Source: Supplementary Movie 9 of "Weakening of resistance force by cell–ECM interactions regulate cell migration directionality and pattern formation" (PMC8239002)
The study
The authors culture normal human bronchial epithelial (NHBE) cells on dishes, with or without a covering layer of Matrigel (a laminin-rich extracellular matrix gel), and use time-lapse imaging, micropatterning, optical tweezers and mathematical models to study how cells and the surrounding matrix affect each other during migration.

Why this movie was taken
It is the no-gel condition of a pair of movies following individual NHBE cells; the other movie shows cells under Matrigel. Here dispersed cells sit on a dish in culture medium with no Matrigel on top. Single panel, transmitted light (phase-contrast appearance), no fluorescent markers, so colours or brightness do not report any specific molecule. Live images were taken every 5 min; the printed clock runs from 0:05 to 26:50, read as hours:minutes, which fits about 322 distinct images. No scale bar is visible in the first and last frames. The faint rings at the left are not explained in the paper.

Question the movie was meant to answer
How do individual NHBE cells move, and how do they behave relative to neighbouring cells, when no matrix gel covers them?

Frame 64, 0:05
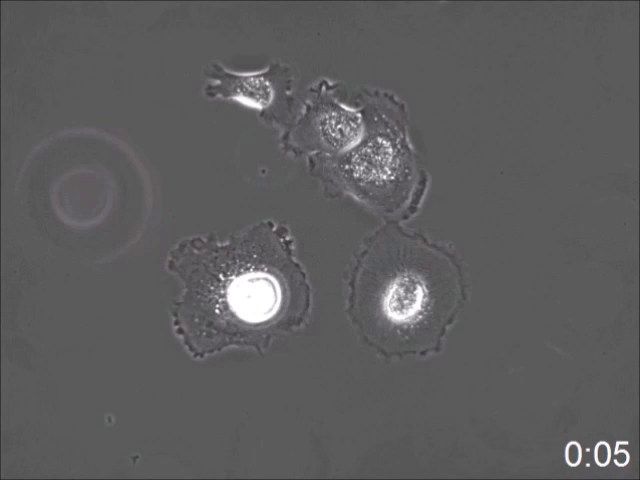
These are normal human bronchial epithelial cells, probably basal-like progenitors as such cultures usually are, which in the airway sit on a laminin-rich basement membrane and crawl to close wounds. A crawling epithelial cell pushes out a lamellipodium by Arp2/3-driven actin polymerisation, grips the substrate through integrins and pulls its body forward with myosin II. Where cells meet, cadherin junctions can hold them together, or contact can make them retract and turn away. With no gel on top, each cell can use only the dish, its own secreted matrix and its neighbours, so the movie tests how far cells move and whether they stay together or separate.

At the start, five cells or so are attached and spread. The lower right cell is nearly radially symmetric, with a thin ruffled lamella all around its granular centre, so it has no obvious front yet. The lower left cell is also broadly spread, but carries a very refractile round body, either its own thick centre or a rounded cell on top; one frame cannot tell. Above, two cells are closely apposed, and a smaller, less spread cell reaches toward them. The pair also touches the lower right cell at a narrow point. Whether these contacts are adhesive junctions or passing touches, later frames must show.

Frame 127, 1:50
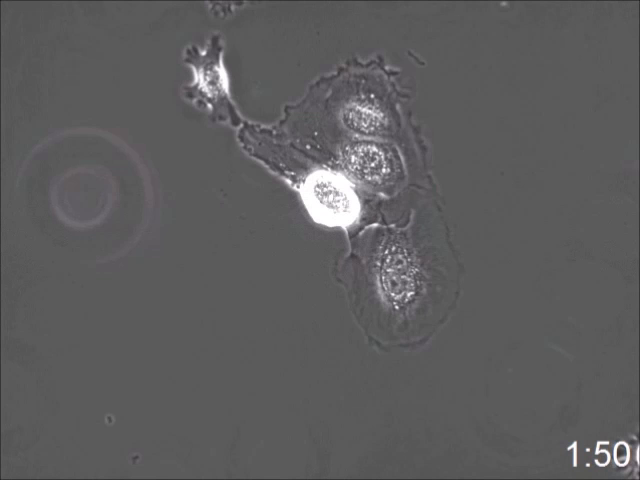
The separate cells are gathering into one group, and contact so far favours holding on over turning away. The lower left cell first ruffles and shifts without clear direction, meets the middle cell at about 0:55, then spreads along it and travels roughly one cell diameter into the group. Its refractile body flattens at 1:35 into a granular oval, then thickens again by 1:50, so it is most likely this cell's own body rather than a rounded cell on top. That thickening comes as its broad outer lamella withdraws, leaving a narrow extension and a thin strand to the lower right cell, which suggests myosin-driven contraction against remaining attachments.

The original pair stays together while rearranging, and its point contact with the lower right cell widens by 0:40, consistent with cadherin adhesion, though no junction protein is labelled. The small cell separates early, stays poorly spread, changes its axis repeatedly, and regains contact through a thin process by 1:50. Contacts are therefore reversible.

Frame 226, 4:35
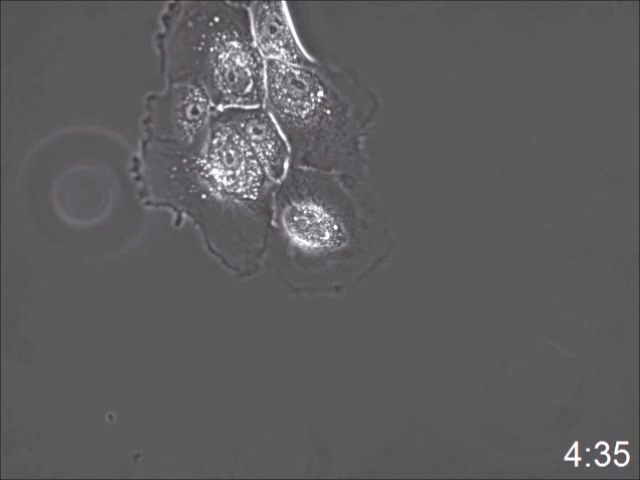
The loose group becomes a cohesive sheet, so contact now leads to lasting adhesion. The small cell is drawn in by 2:15 and flattens at the border by 2:45, while the thick cell flattens over the same period without dividing, supporting temporary contraction. A newcomer joins by 2:45 and another follows behind. Small openings between cells at 3:15 soon close, leaving smooth, refractile boundaries that suggest tightly apposed, probably cadherin-linked edges under tension.

The junctions still allow neighbour exchange: one of the original pair has a free edge at 3:15 but is enclosed by 4:35, as the newcomer spreads down beside it to meet the lower right cell. Ruffled lamellae persist on free edges, consistent with contact limiting protrusion locally.

The group shifts about one cell diameter up and left. The lower right cell follows although its broad lamella faces away, so its neighbours are probably pulling it, though hidden protrusions beneath them could contribute.

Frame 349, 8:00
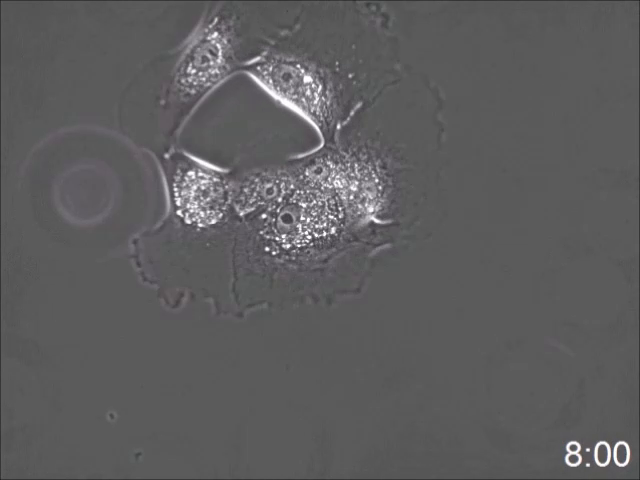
The outward crawl of the border cells now overcomes adhesion in the middle, and the sheet tears open internally without coming apart. The group first moves back down, and further left, so its earlier drift was not persistent. A slit opens between the two upper cells from about 5:55, seals by 6:45, reopens by 6:55 and then widens abruptly by 7:25 into a hole larger than a cell body, so the first split was reversible. The surrounding cells carry broad lamellae facing away from the hole, so they probably pull in opposing directions until the weakest contacts fail.

The cells still hold each other at the corners, keeping the ring closed at 8:00. The upper edges of the hole are smooth and bright, consistent with contractile actomyosin, though no cable can be seen. Along the lower edge a thin ruffled lamella creeps into the hole from about 7:35, so the lower cells do try to crawl in, but the hole does not close. Within the ring, the left cell moves down beside the lower group, so neighbour exchange continues.

The lower right cell thickens at 5:10, then flattens by 6:15, showing two small nuclei side by side, as it did at 2:05 to 2:50. They stay paired to about 7:45 with no boundary between them, so the cell is probably binucleate.

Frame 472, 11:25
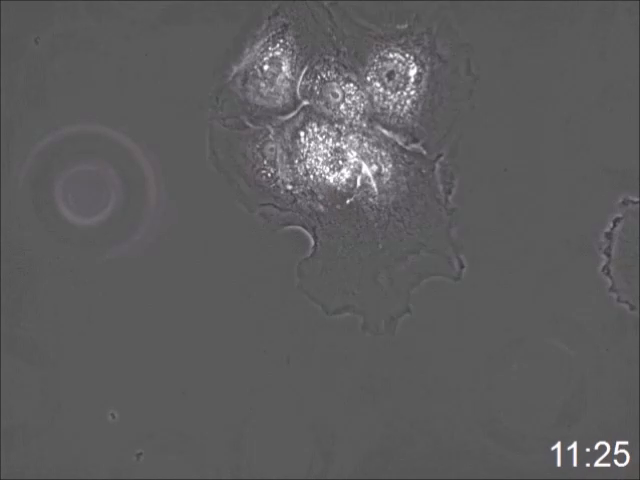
The ring fails at one corner, but the remaining contacts hold and the broken ring folds into a compact cluster. By 8:10 the upper left cell has let go of the lower group, and by 8:20 its rear is drawn into a narrow tail while it stays joined to its upper neighbour. The hole is therefore lost by opening outward. Neither the tension along its edges nor the lamella the lower cells keep spreading into the gap closed it. The group forms a bent chain, then a column by 9:45, as the upper left cell returns.

The lower left cell, briefly the tip of the chain, loses its outward lamella, elongates and moves in among its neighbours between 9:45 and 10:50. Pulling by neighbours or its own crawling could do this. Its granular body now seems to overlap another cell, so neighbours probably slide over or under one another.

Two small nuclei still lie next to each other at the right of the lower group at 9:05 to 9:10 and again at 10:20 to 10:40, while their neighbours change places around them. They are probably the same pair, which supports the binucleate reading. At 11:25 the downward lamella has scalloped edges, suggesting local retraction between adhesions, and another cell enters from the right.

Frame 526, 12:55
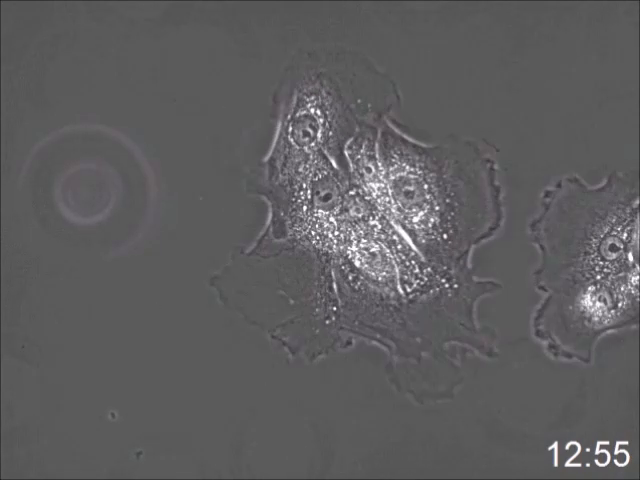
The cluster now behaves as one cohesive body under tension, moving about one cell-body length, mostly downward and slightly to the right, while its cells slide past each other. By 12:10 the cells have lined up along a diagonal, and the right-hand cell slips down beside its neighbours along a long, bright boundary, so the junctions probably remodel without letting go. The upper left cell spreads a lamella outward, yet its stretched body travels the opposite way with the group, which supports pulling by neighbours.

Smooth, concave edges span the border between protrusions, consistent with contractile actin arcs strung between adhesions. The downward lamella partly withdraws by 12:25, and new protrusions then spread on several sides by 12:55, so no single leader is established. At least six nuclei are now distinguishable, but overlap hides whether the paired nuclei are still together.

The cell entering from the right proves to be at least two attached cells. Their ruffled lamella advances, and the cluster's right-hand edge also extends, leaving only a narrow gap; neither has retracted, but contact has not occurred.

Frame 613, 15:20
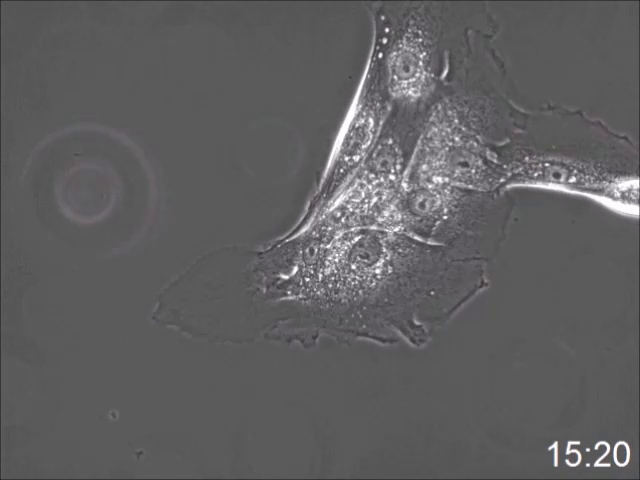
The two groups fuse on contact, and the enlarged group is then drawn out by cells crawling in different directions. By 13:20 their lamellae have met along a thin, unruffled boundary, while ruffles persist on free edges, which strengthens the case for local contact inhibition of protrusion without retraction. The newcomers, now with at least three nuclei visible, stream in rather than stopping at that line. By 14:35 two of their nuclei lie beside and partly across the resident right-hand cell, so they are probably sliding over or under it.

The upper cell advances behind a broad lamella and its left neighbour is stretched long behind it, while the lower left border sends out a wide fan by 15:20. A narrowing cell bridge still ties the group to the right. Smooth, concave, refractile edges on the left flank and beneath the bridge suggest actomyosin tension between these anchors. Adhesion holds for now, but no common direction emerges.

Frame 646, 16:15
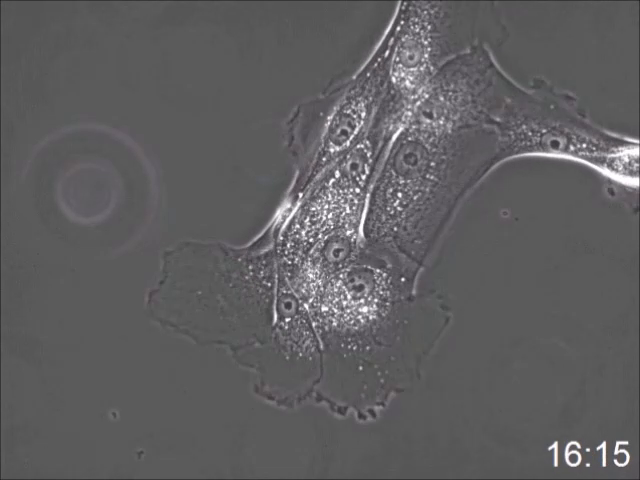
The group is now pulled lengthwise as its lower cells crawl away from the bridge and upper cells while adhesion holds. The lowest cell swings its protrusion from sideways to downward, and by 16:15 it and its left neighbour share a scalloped front, their nuclei following. The lamella beside the bridge withdraws quickly, between 15:30 and 15:40, leaving a smooth concave edge that lengthens as the front advances. The flank above the bridge also becomes concave, which fits protrusion collapsing into contractile arcs between anchors.

Inside, one nucleus beside the right-hand cell travels down into the lower group, while another emerges near its old position from 15:45. No cell rounds up, so this is probably unstacking of overlapped cells rather than division. A bright boundary then separates the two streams, supporting sliding with contact retained.

The long left cell pushes ruffles out through its previously taut flank by 16:15, so a tensed edge can resume protrusion. The left fan barely advances, so the downward front now dominates, perhaps briefly.

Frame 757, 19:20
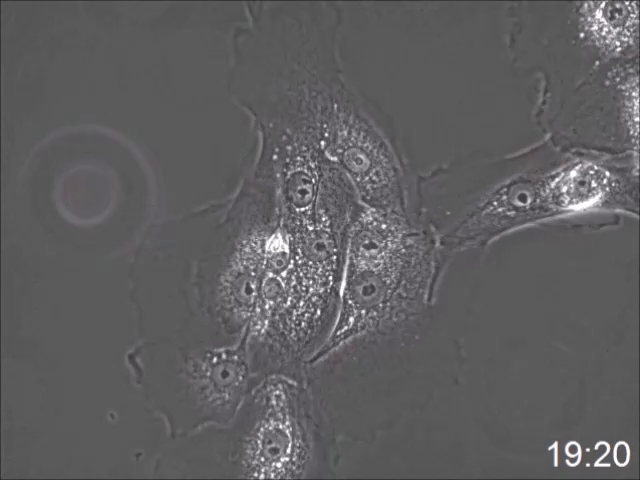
The lowest cell breaks ahead of the group but not free of it, while the rest contract toward one another and spread lamellae in several directions. Its nucleus advances quickly until about 17:45, then stalls after 18:20 with its narrowed rear still touching the group, so a single leader does not carry the sheet along. The upper cells move down about a cell length even as one extends a wide lamella upward, again favouring pulling by neighbours over their own protrusion.

The left flank is taut and concave at 17:15 above a bright fold that rounds into a knot by 17:30. From 18:40 bright strands run from the knot around two small nuclei lying one below the other, so the knot is probably the contracted tip of a narrow cell, perhaps a binucleate one. A neighbour's lamella then spreads along this flank. The bridge cell also stays thin and bright to about 18:10, keeping a sharp boundary with the group, then flattens and spreads by 19:20. Its junction is now narrow but intact. New cells enter at the upper right from about 17:45, and their lamella meets the bridge cell by 18:50 without evident recoil.

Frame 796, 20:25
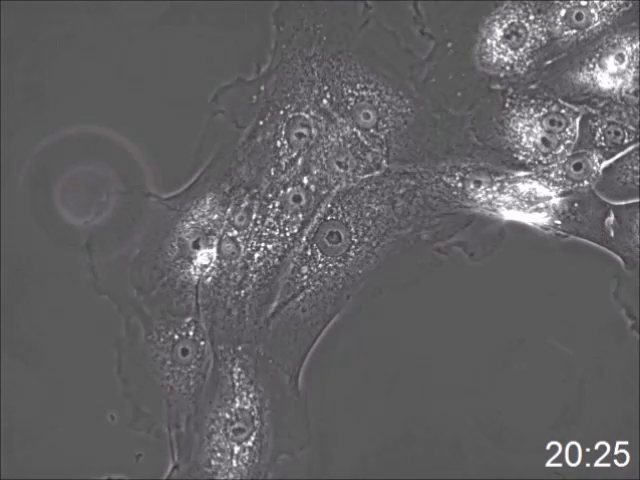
The group reverses its drift and moves up as a second, larger sheet joins it, turning the narrow bridge into a broad connection. The upper nuclei travel up about half a cell length behind their lamella, so these cells now follow their own protrusion. The lowest cell is drawn back slightly and widens its contact with the group, so its breakaway was temporary.

The incoming cells, at least six nuclei by 20:25, advance together. Their lamella meets the group's above the bridge by about 19:55, and the ruffles there fade without recoil. The bridge cells move inward while the rear one thickens and brightens, probably contracted or crowded from behind.

Below the bridge, the right-hand cell's wide lamella collapses between 19:40 and 20:05, leaving a long, smooth, concave edge consistent with tension between anchors. Its two nuclei then separate across the bright internal boundary, favouring overlapping cells over one binucleate cell.

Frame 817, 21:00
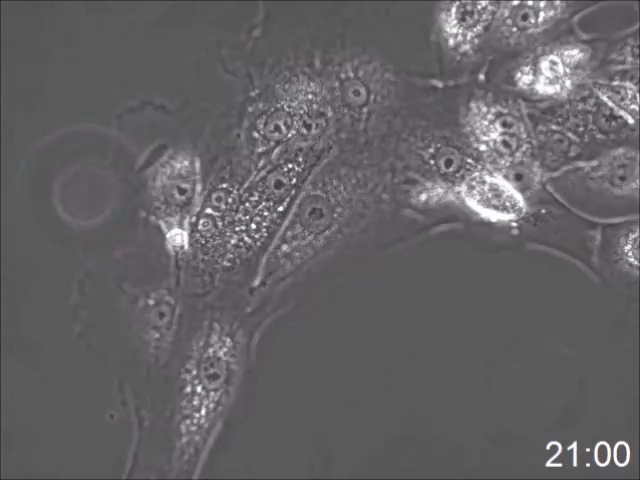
The merged sheet keeps moving up and left, and the lagging lowest cell is now pulled along with it. Its nucleus travels about half a cell length toward the group while its body narrows. By 20:40 the right-hand cell's lower corner has given way, and the free edge becomes one smooth arc running down the lowest cell's flank. Losing an anchor while keeping cell–cell contact fits tension redistributing along the border.

The left cell, by contrast, helps drive itself. Its taut upper flank sprouts a ruffle by 20:45, and its nucleus follows upward, while bright strands stretch from its rear to the knot that formed earlier on this flank. The knot sits against a granular neighbour whose two small nuclei stay side by side, so the left cell seems tethered there. Another nucleus climbs faster than those around it and ends beside a third, so cells still slide within the sheet.

The incoming cells press inward. One of them also carries two nuclei that travel together without a visible boundary, so it too may be binucleate. The bright bridge cell shortens from a spindle into a thick oval, which favours contraction or crowding; I see no division.

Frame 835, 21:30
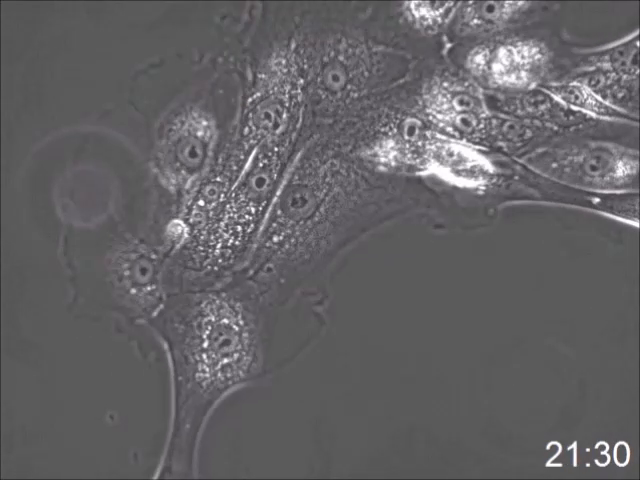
The merged sheet keeps moving up and left, but its border cells switch back from tension to protrusion. The lowest cell is drawn toward the group, and its spindle shape gives way to a broad body on a narrow tail. Its left edge becomes a smooth arc by 21:15, consistent with tension on the tail's anchor. Its previously taut right flank sprouts ruffles by 21:10, and by 21:30 a lamella has spread into the concavity. A smaller ruffle breaks the arc beneath the bridge from 21:15, so a taut border does not stay locked.

The left cell advances behind spreading ruffles and pulls away from the bright knot. Its nucleus moves from just under two to more than three nuclear diameters from the knot between 20:55 and 21:30. The strands joining them converge into a funnel, then thin and fade as the cell flattens. The knot stays beside the granular cell with two small nuclei, so the left cell is releasing a tether rather than drawing in its own rear. The cell below it also moves up and left behind its own lamella.

The incoming cells move faster than the resident right-hand cell, so they press closer. The bright bridge cell lengthens again by 21:10, so its shortening was transient. The incoming cell's two nuclei still travel together, strengthening the binucleate reading.

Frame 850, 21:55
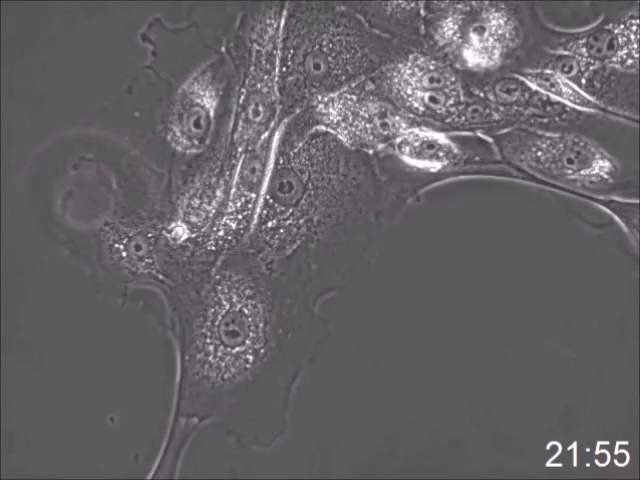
The sheet keeps moving up and left while the lowest cell spreads behind the group. Its ruffled lamella fills the hollow on its right flank and overtakes the upper tail by 21:55, yet its nucleus moves up slightly, so this protrusion does not set its direction; neighbours probably still pull it.

The border under the bridge switches the other way: its small ruffle fades by 21:35, and the smooth arc then lengthens inward, consistent with renewed tension. The lower left cell's lamella also withdraws, extending the tail's taut left arc as its nucleus moves up. Above it, the left cell climbs clear and leaves the bright knot behind beside the granular cell.

Incoming cells still outpace the resident right-hand cell. The foremost spreads a granular, irregular front across its upper part, probably over or under it. The bright bridge cell thins enough to reveal an intact nucleus with nucleoli, and a bright, thick cell above it does the same, so both were more likely contracted or crowded than dividing. The paired nuclei still travel together with no visible boundary.

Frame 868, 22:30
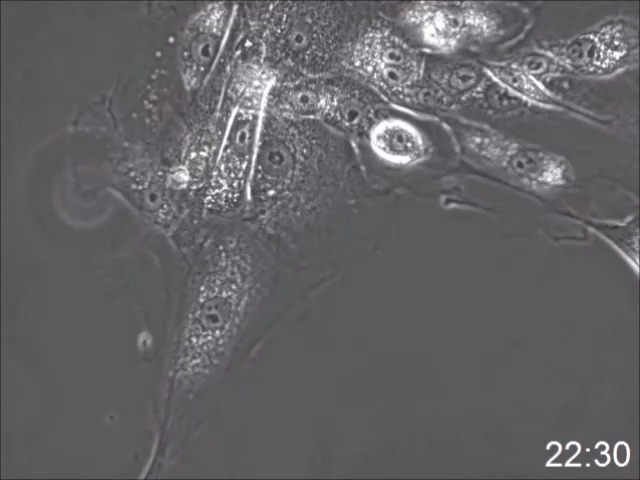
The sheet keeps travelling up and left while its lower border redistributes protrusion and tension. The lowest cell loses its right lamella between 21:55 and 22:10, narrowing to a spindle. It then spreads a thin lamella across the formerly taut left hollow from 22:15, so its polarity flips sides while its nucleus still inches toward the group, again favouring pulling by neighbours. Beneath the bridge the taut arc gives way to ruffles by 22:10, which persist to 22:30, perhaps as tension there relaxes.

The upper left cell climbs almost a cell length, outpacing its neighbours along a bright boundary. The foremost incoming cell's granular front reaches the straight internal boundary by 22:10; by 22:30 granular material covers a nucleus beyond it, so cells probably overlap there. A second nucleus is visible in that stream from 22:10, more likely unstacked than newly divided.

The bridge cell thickens again into a bright, rounded oval. Its nucleus and nucleoli remain visible, so I see no mitosis yet, though early rounding before division is possible.

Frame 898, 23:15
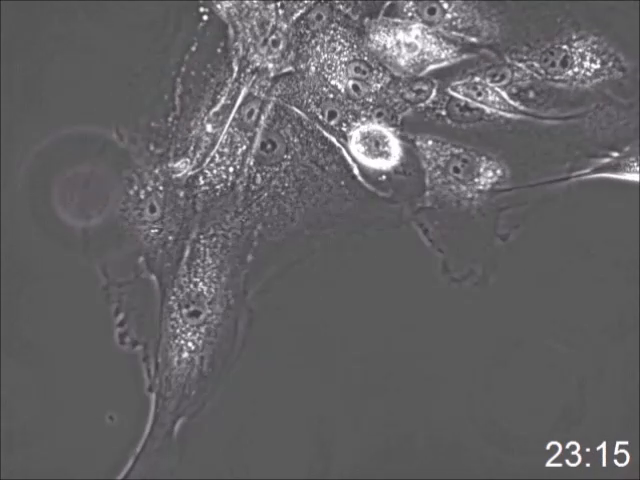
The bridge cell stays rounded with its nucleus still present for most of this interval, which makes mitosis only a possibility. Its bright body, already rounded by 22:30, drifts left. Its nucleus and a nucleolus are clear at 23:00 and fainter but still detectable at 23:15. In a dividing cell the nuclear envelope would be expected to break down soon after rounding, so contraction explains this delay at least as well. A thin margin beneath it stays spread, so it keeps its place in the sheet.

The cell behind it advances about a body length, flattens and widens, while a thin taut strand still ties it to the cells on its right. Lamellae along this border protrude and withdraw until 22:50, then a broad ruffled one spreads downward, across the direction of travel.

The foremost incoming nucleus probably crosses the top of the straight internal boundary. That boundary dims as its left neighbour lengthens, consistent with remodelled overlap. The upper left cell climbs out of view.

The lowest cell fills its left hollow with ruffles by 22:40. Its nucleus now shifts sideways toward them instead of up, so its own protrusion may be steering it again.

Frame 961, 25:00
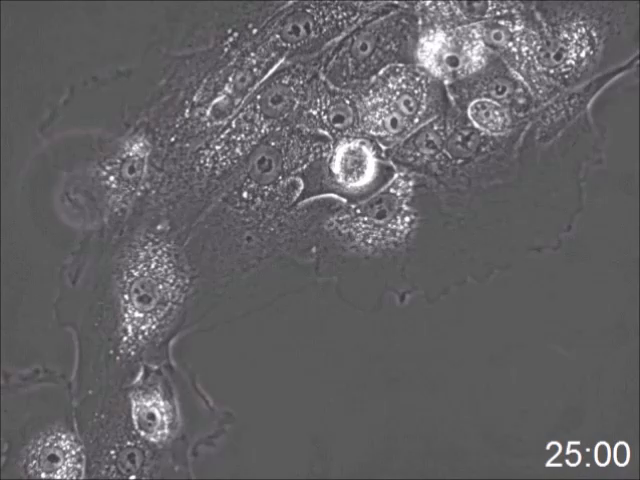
The rounded bridge cell stays rounded without dividing, so mitosis remains unproven. It has now been rounded for about two and a half hours, and from about 23:20 to 25:00 its centre is granular with no clear nucleus, metaphase plate or furrow, longer than a normal epithelial division usually takes. A mitotic delay or sustained contraction could explain this, since the halo of a thick cell can also hide an intact nucleus. As its spread margin changes, the long boundary on its left breaks into curved lobes by 24:10, consistent with neighbours advancing into the space.

The follower slides down and left beneath it along a taut edge, losing its rightward strand by 24:45. A vast scalloped lamella spreads along this border, yet the sheet's up-left drift largely stops. The paired nuclei shift down and right, now within one visible outline at 25:00, strengthening the binucleate reading.

The lowest cell moves left behind its lamella. Another cell climbs along its tail from 24:10 and others follow, so the tail probably linked it to cells out of view, revising my view of it as simply a substrate anchor.

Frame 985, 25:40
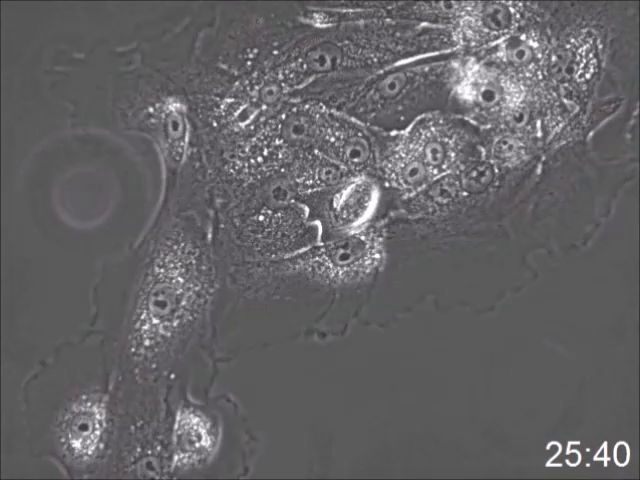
The sheet now reverses, its upper cells moving down and right by about one and a half nuclear diameters behind the broad scalloped lamella, which also spreads downward and into the hollow beside the lowest cell. This protrusion, which had not moved the sheet by 25:00, probably now steers it. The lower left cell climbs meanwhile, so this is not whole-field drift.

The upper left border narrows into a spindle with a smooth taut arc, consistent with contraction as its lamella withdraws. The lowest cell's left flank is also taut at 25:20, but by 25:40 a ruffled lamella borders it. Below, the bright climbing cell bulges sideways off the column behind its own lamella, probably no longer following the others.

The rounded cell becomes oval and loses part of its halo, suggesting slight flattening without a furrow; two neighbouring lobes advance over its dark margin. Prolonged contraction now seems likelier than normal mitosis. The paired nuclei keep a single outline, now sharply bounded above, further supporting binucleation.

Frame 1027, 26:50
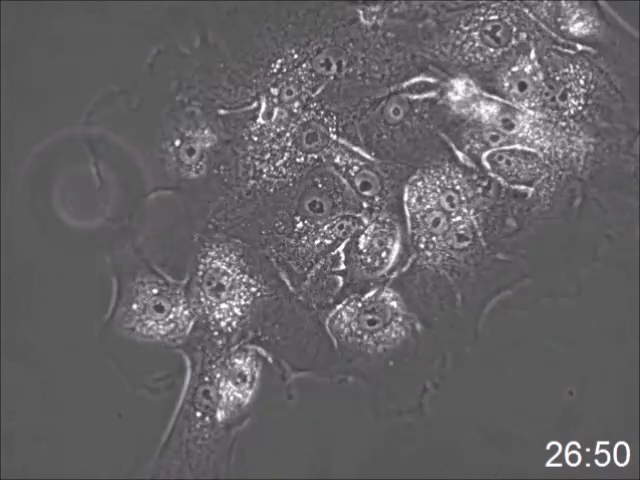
The sheet finishes still cohesive, its lower front moving down and right while stragglers rejoin from the left. The follower beneath the rounded cell travels nearly three nuclear diameters behind the lamella, the paired nuclei about two and the upper left cells about one, a gradient that favours traction from this border over pushing from behind.

The lowest cell moves right, toward the group, as the hollow between them fills with lamella. The left climbing cell withdraws its sideways lamella and thickens by 25:55, then reaches the lowest cell by 26:15, spreads a new ruffled lamella and flattens beside it. The bright cell on the other side, which had bulged outward, lengthens along the column again, so its departure was temporary. Taut arcs form beneath the left climber while the upper left spindle spreads again, so tension and protrusion keep trading places.

The rounded cell flattens with no furrow and no new daughter, and by 26:20 to 26:50 it shows a single oval nucleus with nucleoli. That favours prolonged contraction over division, though return from an aborted mitosis cannot be excluded. The paired nuclei travel together to the end.

Without gel, these cells stay motile, adhere after contact and exchange neighbours, but no common direction lasts in this movie.

